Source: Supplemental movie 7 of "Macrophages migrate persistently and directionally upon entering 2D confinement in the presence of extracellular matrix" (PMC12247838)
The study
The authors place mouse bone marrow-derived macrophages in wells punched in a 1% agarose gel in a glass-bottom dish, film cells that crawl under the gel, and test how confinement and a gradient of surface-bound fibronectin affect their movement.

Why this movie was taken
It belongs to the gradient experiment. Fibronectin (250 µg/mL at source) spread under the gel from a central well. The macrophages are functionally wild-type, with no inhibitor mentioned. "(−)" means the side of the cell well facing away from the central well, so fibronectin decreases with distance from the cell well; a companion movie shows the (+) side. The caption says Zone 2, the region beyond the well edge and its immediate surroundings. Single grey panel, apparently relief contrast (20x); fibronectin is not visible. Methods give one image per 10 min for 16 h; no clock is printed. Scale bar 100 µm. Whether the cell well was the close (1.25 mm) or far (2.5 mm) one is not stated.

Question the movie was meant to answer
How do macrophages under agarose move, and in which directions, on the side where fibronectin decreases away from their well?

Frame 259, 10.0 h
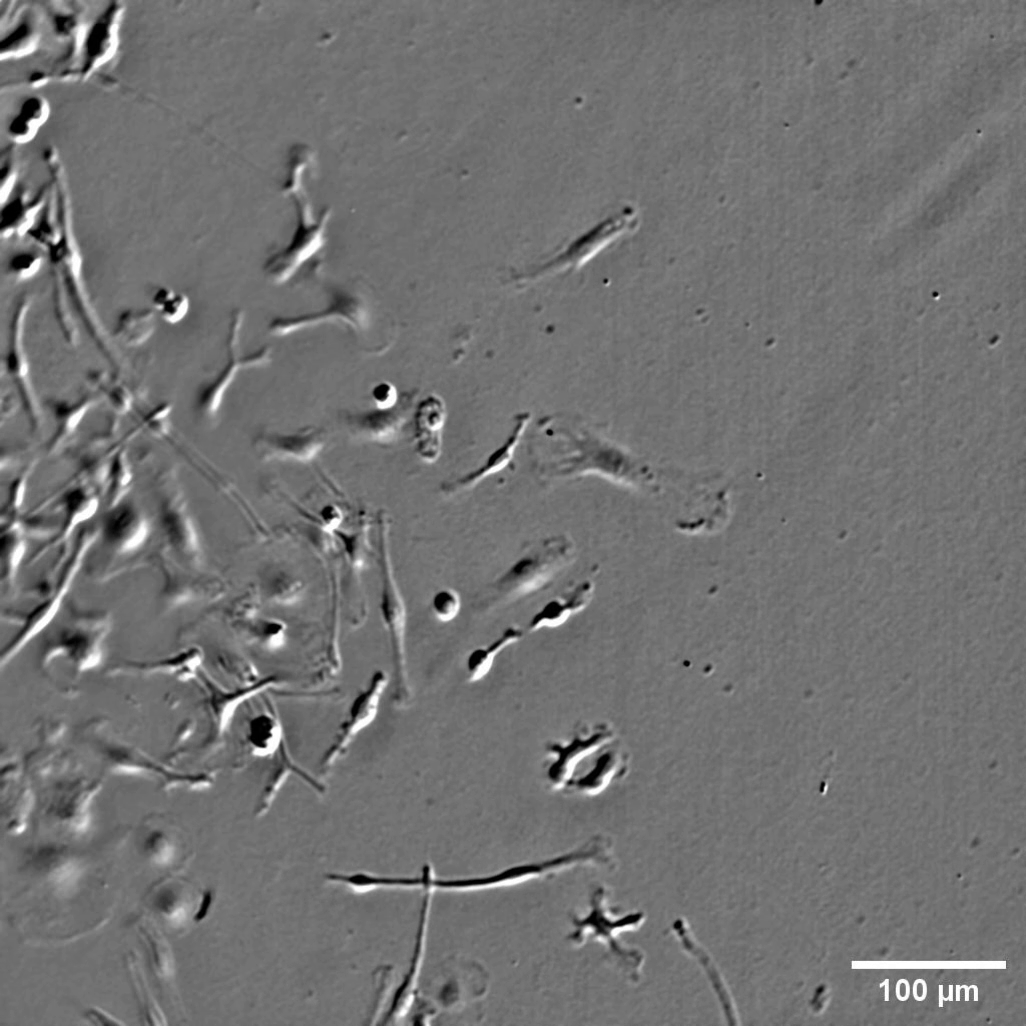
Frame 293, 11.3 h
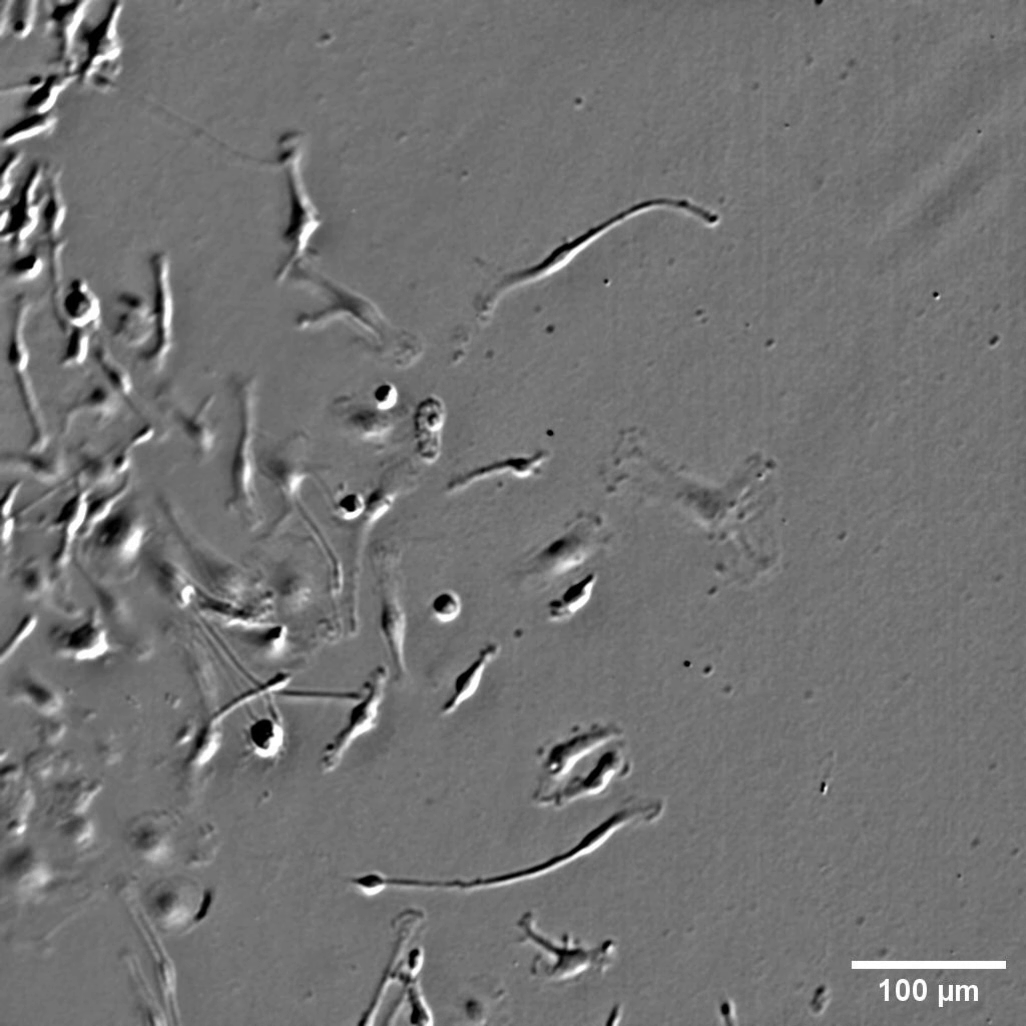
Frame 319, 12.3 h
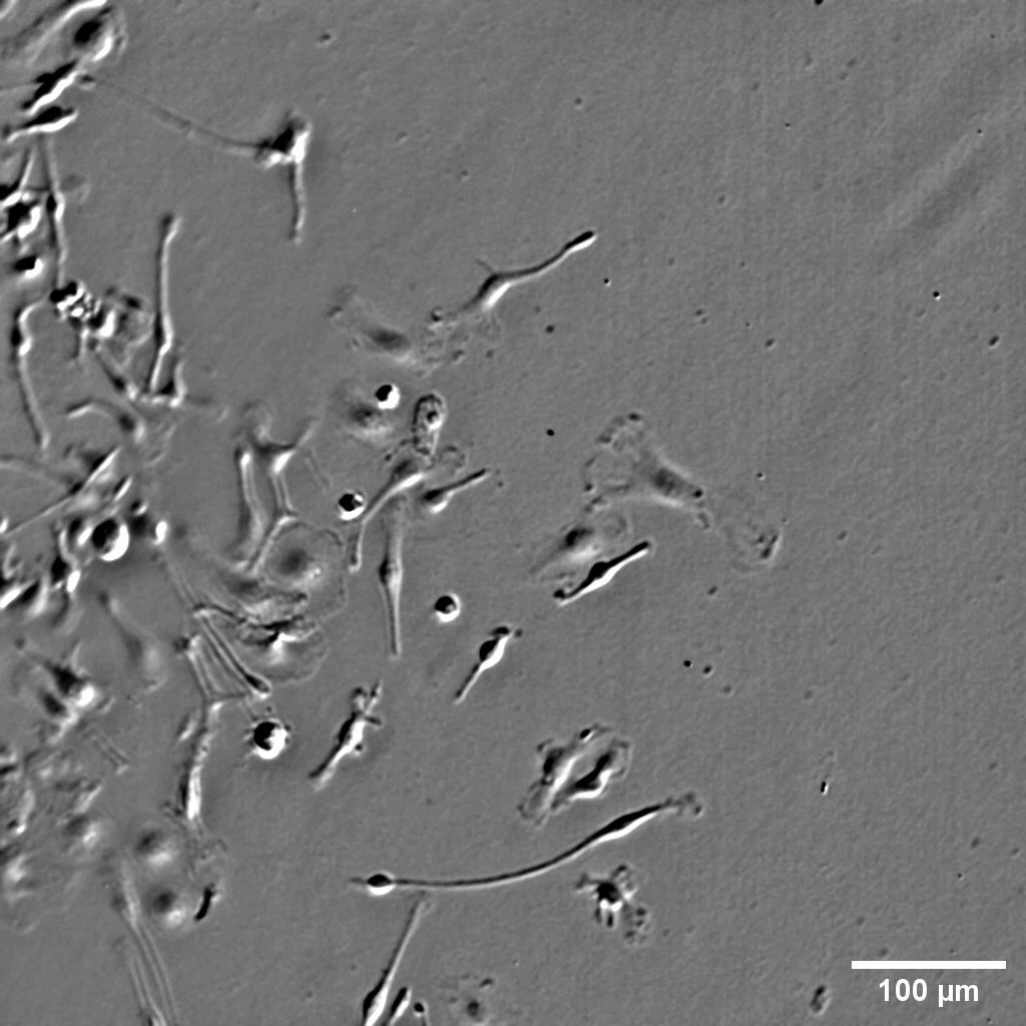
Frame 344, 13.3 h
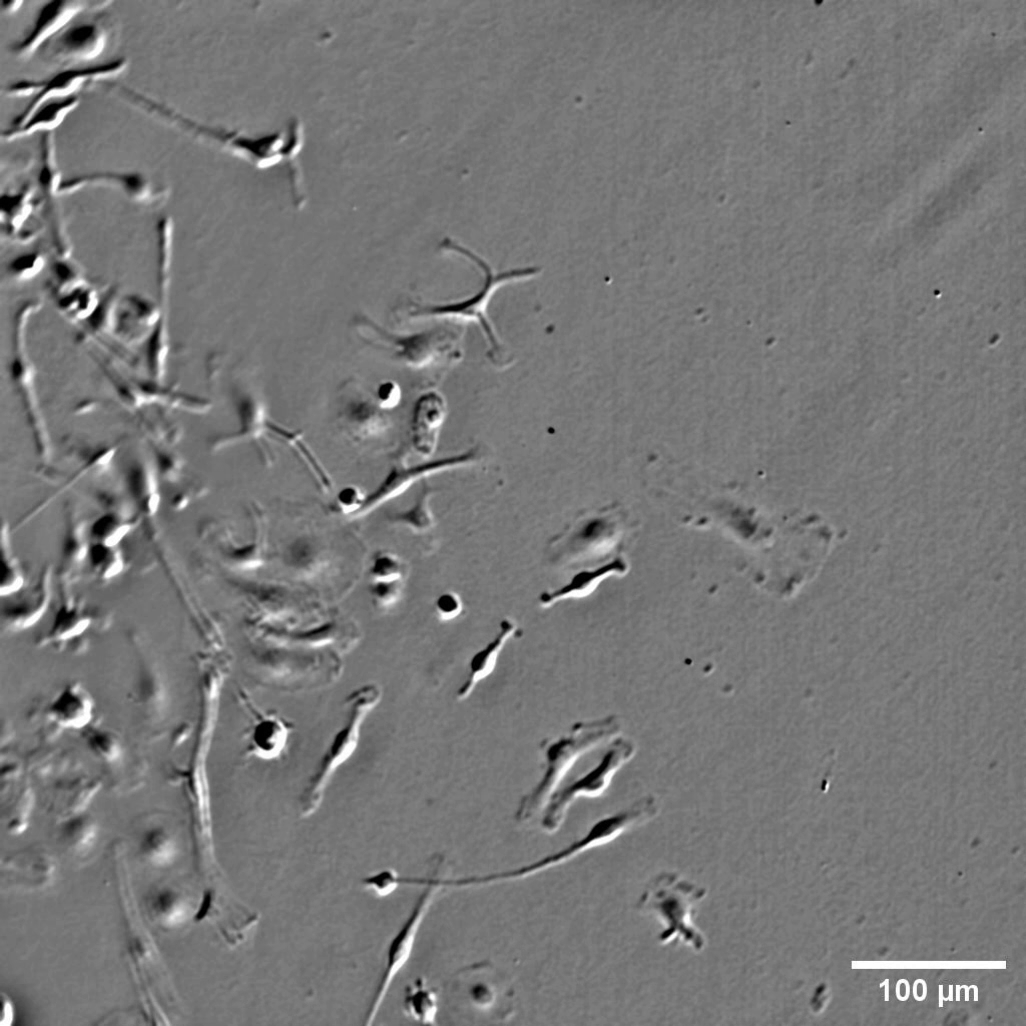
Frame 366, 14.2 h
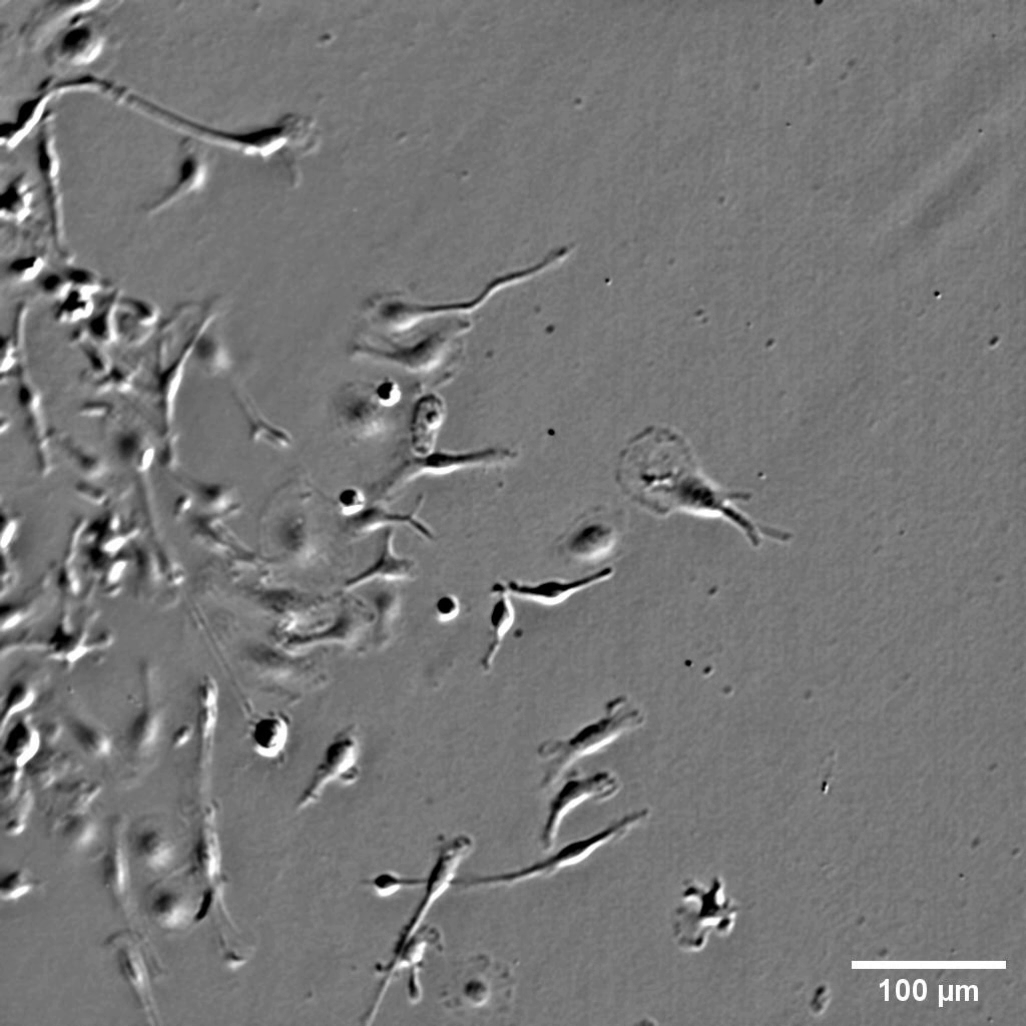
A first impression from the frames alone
Long parallel tethers appear on the stalled round cell hours after it rounded, so they may belong to its neighbours. Seen: the cell is round by about 5.5 h and carries only short spikes until about 9.6 h. From 10.0 h, long straight parallel strands run between it and neighbouring macrophages. Several lie side by side at 11-12.3 h, and a pair remains until about 14.5 h. A neighbour lies against it at 9.2-9.6 h. Established: retraction fibres form while a cell rounds, anchored where it had been spread. Inference: fibres first seen over four hours later fit that origin poorly, and this revises the earlier notes that called them the round cell's own. Macrophages may have touched it, failed to engulf it and backed away, drawing out membrane tethers or nanotube-like links. Old fibres lying out of focus until 10 h are an alternative.

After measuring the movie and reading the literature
Passing macrophages seem to draw strands from round cell
In one round macrophage in one movie, long thin parallel strands appear hours after rounding and lengthen behind neighbouring cells that crawl past or pull back, so they look like the neighbours' stretched trailing edges, though no membrane label shows whose they are.

What could not be tested comes first: no membrane label, death marker or z-focus exists here, and this is one round cell in one movie, with no second example in four other movies sampled coarsely. Figure 3, the later supplement pages and the Methods text stayed unopened when the call limit was reached.

A macrophage at the crowd edge rounds early and stays round and undivided. By about 3.8 h it is compact with short spikes, as expected of a cell pulled in from a spread shape. The question is why much longer parallel strands run from it hours later, and whose they are.

Followed through the 97 distinct images, an elongated macrophage with a bright front approaches from the lower left, reaches the round cell at 8.8-9.0 h, slides along its right side and leaves from its upper right at 9.5-9.7 h. Strands appear in the gap it opens, and three or four soon run in parallel. At least one is continuous in projection with the passing cell's tail. The sector had been clear for about an hour while the round cell stayed sharp; before that it was too crowded to judge.

The strands then lengthen with moving neighbours in both episodes. The bright blob moves away at about 0.73 um/min, to about 165 um. Later the blunt tip of a thick process retreats along the same line at about 0.86 um/min, with a strand pair spanning the gap until 14.5 h; ten minutes later the pair is gone and short stubs remain. Tracking was guided by hand, and a few points jumped to other bright edges. Both speeds lie within the range plotted for migration in the paper.

Some measurements do not help. Ridge counts and contrast in a ring round the cell do not separate strand frames from others, and faint lines already ran to the lower-right neighbour at 8.2 h.

So the long upper-left strands are probably drawn out by neighbours, as the reader suspected. Failed engulfment and nanotubes are not shown. Parallel strands also stretch between other macrophages here, so trailing edges and retraction fibres caught at the round cell are the simplest account. Whether they grip its membrane or the glass is undecided.

The parts of the paper read do not mention this; Supplementary Figure 1B shows a long branched tail on one confined macrophage. Drawing a tube between touching cells that move apart is a described model. What is left as new is the setting alone.

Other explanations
1. Membrane tethers or nanotubes drawn between adhering or fused cells (about 20%): contact then separation is the described 'cell dislodgement' route. Same motion as the best explanation; no evidence here for continuity, transfer or suspension above glass, and none against.
2. The round cell's own retraction fibres (about 5%): it has its own short spikes, and the faint lines at 209-212 could be such fibres. Against: the long upper-left strands appear over five hours after frame 100 and lengthen with another cell.
3. Old fibres out of focus until 10 h (about 3%): contrast drifts through the movie and the sector could be checked clearly for only about an hour beforehand. Against: the round cell stays sharp and the strands grow from the contact site.
4. Failed engulfment, a possible reason for the contact and not a separate origin (perhaps 10%): contact of about 50 min (frames 229-250), no cup seen, and the cell travels on. Untested.
5. Display artefact: about 1%; the strands persist over many distinct images and move with cells.

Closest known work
Nearest paper opened: PMC5561213 (passages read), macrophage nanotubes. Same: macrophages, thin long links, and a described model in which touching cells move apart and draw out a tube. Differs: labelled membrane, links above the substrate, cargo transfer shown. Left as new: only the setting, a long-rounded undivided cell under agarose at which strands from a passing cell and a withdrawing process end; 1 case, mechanism untested.
PMC13237313 (passages read): review of the same two formation modes.
Not opened, abstracts only: PMC9786993 and PMC11349668, retraction fibres behind migrating cells; PMC3480409, nanotubes between NK cells and susceptible targets.
The search was small and finding no match is weak evidence.

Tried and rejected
Cross-section ridge counts were contaminated by crossing neighbours and not used. The unguided blob tracker locked onto the round cell and was replaced by guided tracking, which constrains the result and so supports a steady motion only together with the kymograph. Ring ridge count and SD did not separate strand frames from release and pre-strand frames and are not used as evidence of onset. Round-cell centroid was examined for pulling; the 5 px shift at frames 284-289 coincides with loss of the attached tail from the segmented area, so nothing is claimed about force. The focus explanation is disfavoured, not excluded.

